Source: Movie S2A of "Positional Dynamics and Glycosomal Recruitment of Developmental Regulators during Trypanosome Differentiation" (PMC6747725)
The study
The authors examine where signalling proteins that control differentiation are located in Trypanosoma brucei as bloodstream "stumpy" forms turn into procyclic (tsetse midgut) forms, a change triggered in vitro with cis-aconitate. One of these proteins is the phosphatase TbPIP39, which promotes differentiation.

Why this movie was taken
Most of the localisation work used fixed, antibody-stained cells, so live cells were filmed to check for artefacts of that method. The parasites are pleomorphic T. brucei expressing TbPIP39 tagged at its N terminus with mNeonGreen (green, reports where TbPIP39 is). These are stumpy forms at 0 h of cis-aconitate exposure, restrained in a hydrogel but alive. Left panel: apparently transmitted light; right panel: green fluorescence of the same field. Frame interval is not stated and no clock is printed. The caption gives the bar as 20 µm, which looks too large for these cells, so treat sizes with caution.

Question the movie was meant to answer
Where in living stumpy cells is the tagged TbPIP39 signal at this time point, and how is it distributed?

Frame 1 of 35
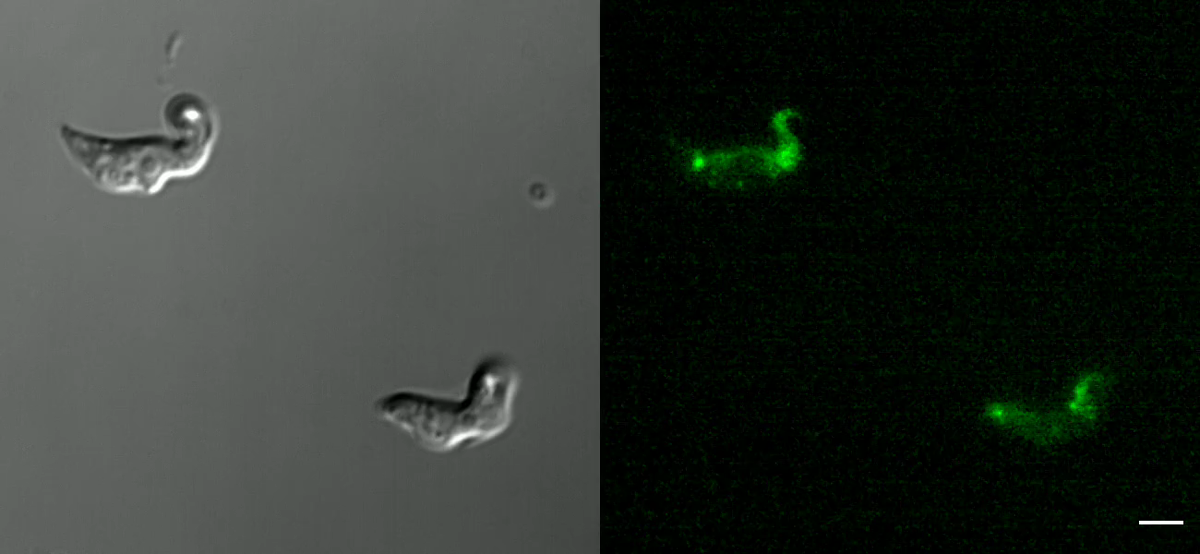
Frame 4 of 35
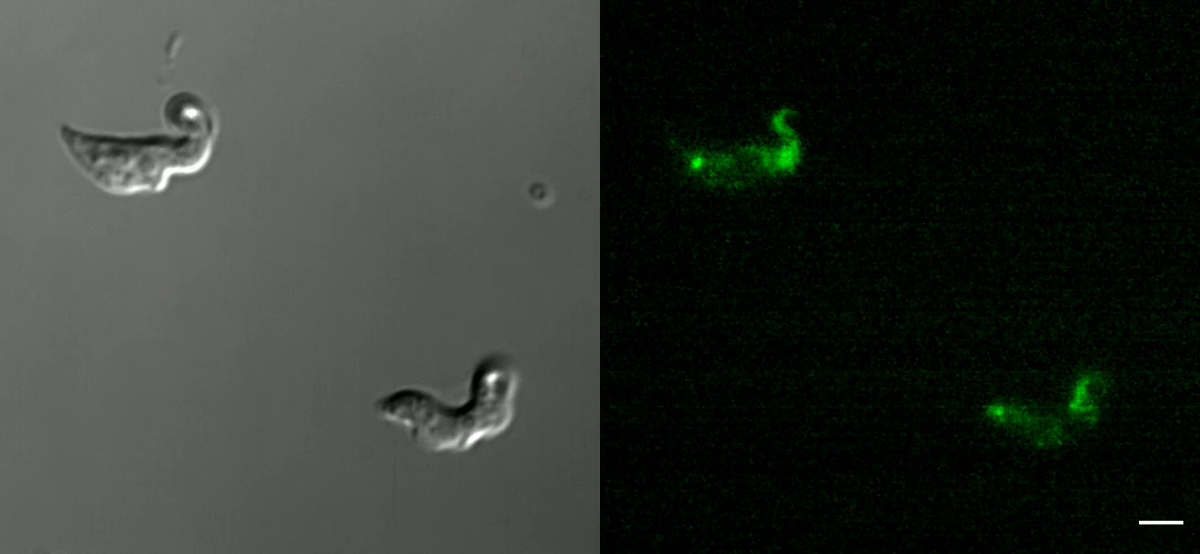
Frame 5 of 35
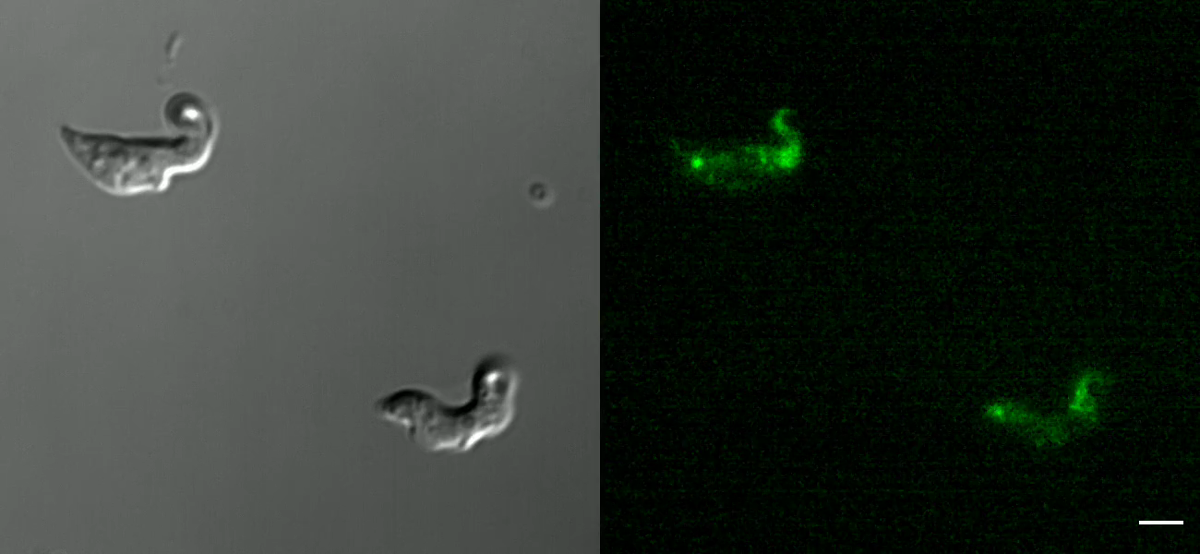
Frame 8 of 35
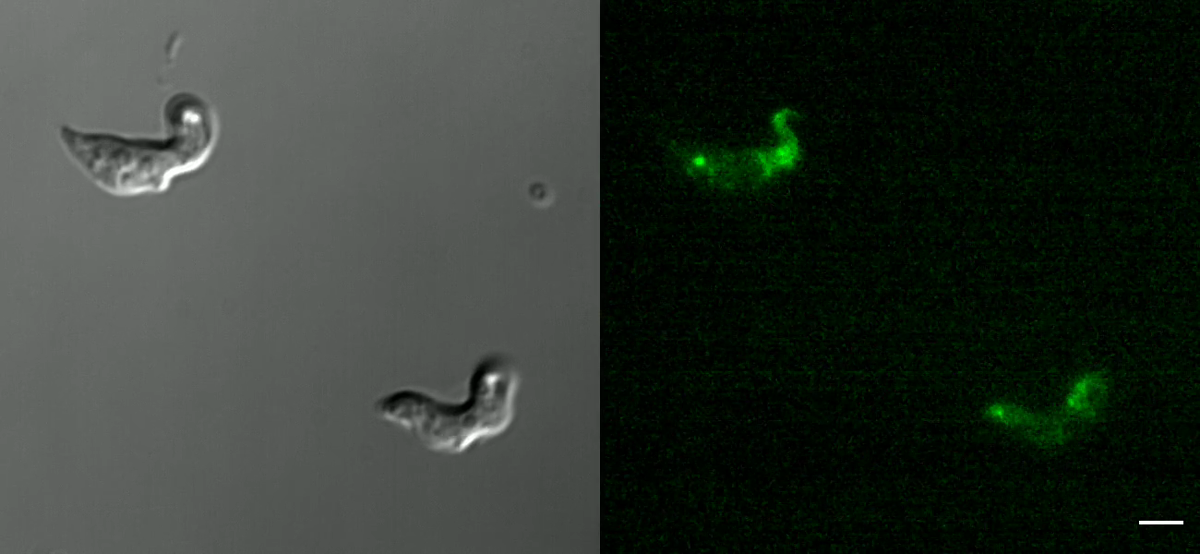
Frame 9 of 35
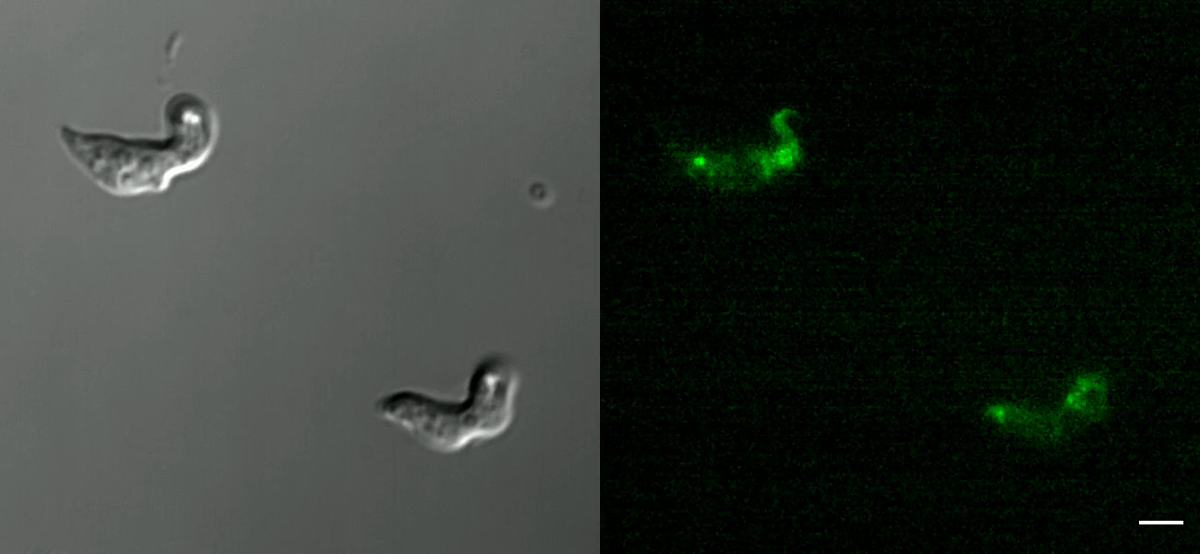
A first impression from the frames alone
TbPIP39 keeps one compact posterior focus per cell while the body flexes, before any cis-aconitate exposure. Frames show: each living cell has one small bright TbPIP39 focus in every frame. It does not split, spread or travel while the body outline and anterior end are reshaped. Established: TbPIP39 has a C-terminal glycosomal targeting signal, and glycosomes are many and scattered, so a purely glycosomal protein would be expected to give many puncta. Inference: the stumpy pool is held at a single site, perhaps beside the flagellar pocket or basal body, and would therefore be placed there before the signal arrives. A rapidly exchanging pool would look equally stable, and a tag artefact at this site is possible.

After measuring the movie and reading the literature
Parasite regulator's rear spot: already reported, minor share
In 2 of 2 living parasites a small glowing spot of the regulator sits near the rear in all 35 frames, as the paper already reports, but over 90% of the glow lies elsewhere in the cell and the clip cannot show that the protein is held at the spot.

African trypanosomes waiting in blood as stumpy forms carry TbPIP39, a phosphatase that promotes their change into the insect form. The first reader saw one persistent posterior spot per cell and inferred that the pool is held there before the signal.

The tests that would identify the spot or show retention (live pocket and glycosome markers, an untagged parent, photobleaching) are absent from these files. What can be measured is this. The spot is present in 2 of 2 cells in 35 of 35 frames, far above noise. Cell A never shows a second maximum; cell B does in six separate frames, and tight doublets below about 10 pixels are usually missed. The spot shifts up to 7 pixels in A and 3.5 in B. It tracks the body only weakly in A and not measurably in B, and the two channels were not simultaneous.

The spot is a minor part of the signal: 7% and 9%. The front of the cell outweighs the rest for every boundary I tried in A (51-80%), but not in B (38-71%). The pool is therefore not confined to one site in either cell. Widefield blur and thick, curled regions may add to the remainder.

Retention is untested. The stated '100 fps (100 ms resolution)' is inconsistent, and the clip may last only 0.35 to 3.5 seconds. 'Before any cis-aconitate' is also uncertain: the live protocol describes cells treated for ten minutes and then spun for ten, though it may cover only later samples. These cells resemble the paper's 1 h YFP cell and 30-minute cartoon more than its 0-minute cartoon.

A dominant spot recurs in the one cell at 2 h, in 38 of 38 frames, with 13% of signal. The one cell at 24 h has about 33 puncta instead.

The paper already reports the result. Its still of this field is Fig S1, captioned predominantly periflagellar with some dispersed glycosomal signal. Fixed stumpy cells show the site apart from lysosome and glycosome markers, together with TbPTP1 and REG9.1, near TbVAP, and in gold-labelled vesicles. The authors conclude that TbPIP39 is poised there for glycosome recruitment.

My verdict: the spot is probably that published pool (about 80%), by inference. What is left is a caveat from two cells: the sharpest spot is not most of the signal.

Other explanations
Rivals 1 and 2 compete for the focus; 3 and 4 concern the rest of the signal and can be true together with the best explanation.
1) Autofluorescence or mNeonGreen artefact at the posterior site: about 7%. For: no untagged or tag-only live control. Against: antibody and YFP fusion give a similar spot in fixed stumpy cells; at 24 h the same fusion gives puncta without a dominant spot, though imaging settings may differ.
2) Unresolved cluster of glycosomes by the pocket: about 13%. For: doublets under about 10 px are usually missed; puncta cluster posteriorly at 24 h; glycosomes lie near the immunogold label. Against: TbPIP39/gTIM correlation below 20% in fixed stumpy cells, and gold is in vesicles distinct from the marked glycosomes.
3) Cells already responding to cis-aconitate: about 35% as an account of the signal outside the focus. For: the live protocol describes adding cis-aconitate, 10 min wait and 10 min spin, and 'differentiating stumpy cells'; resemblance to later time points. Against: movie is labelled 0 h; the protocol may describe only induced samples; some untreated cells also show mixed staining.
4) Curled, thicker anterior regions or cytosolic tagged protein adding widefield signal: likely contributes, share not measurable without a reference channel.
5) Freely exchanging pool: neither supported nor excluded; needs photobleaching.

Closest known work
PMC6747725 (source, opened) is the nearest: same field, same focus, same poised-pool conclusion. Left as new: only the measured persistence (35/35 frames, 2 cells) and focus share (7-9%). PMC6686227 (opened, passages): PIP39 in procyclic cells, primarily glycosomal; no stumpy pocket site in the passages read. PMC3798605 (not opened, abstract only): TbPTP1/TbPIP39 cascade. PMC5380359 (not opened, abstract only): REG9.1 regulator. Five searches gave no later independent test of the site; that is not proof of absence.

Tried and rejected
'Most signal is anterior' as a claim for both cells: narrowed, because B ranges 38-71% with the boundary. 'Focus follows the posterior body': narrowed to weak support in A and none in B. Fixed position in the image: rejected. Phase-correlation tracking: replaced after its control under-read. Lasting split in B: not found; six isolated frames with a second maximum. Saturation: too few pixels to matter; no exact repeated frames, since frame differences are never zero. Single bright spot per cell: rejected. Lysosome: disfavoured by p67 in fixed cells, untested live.

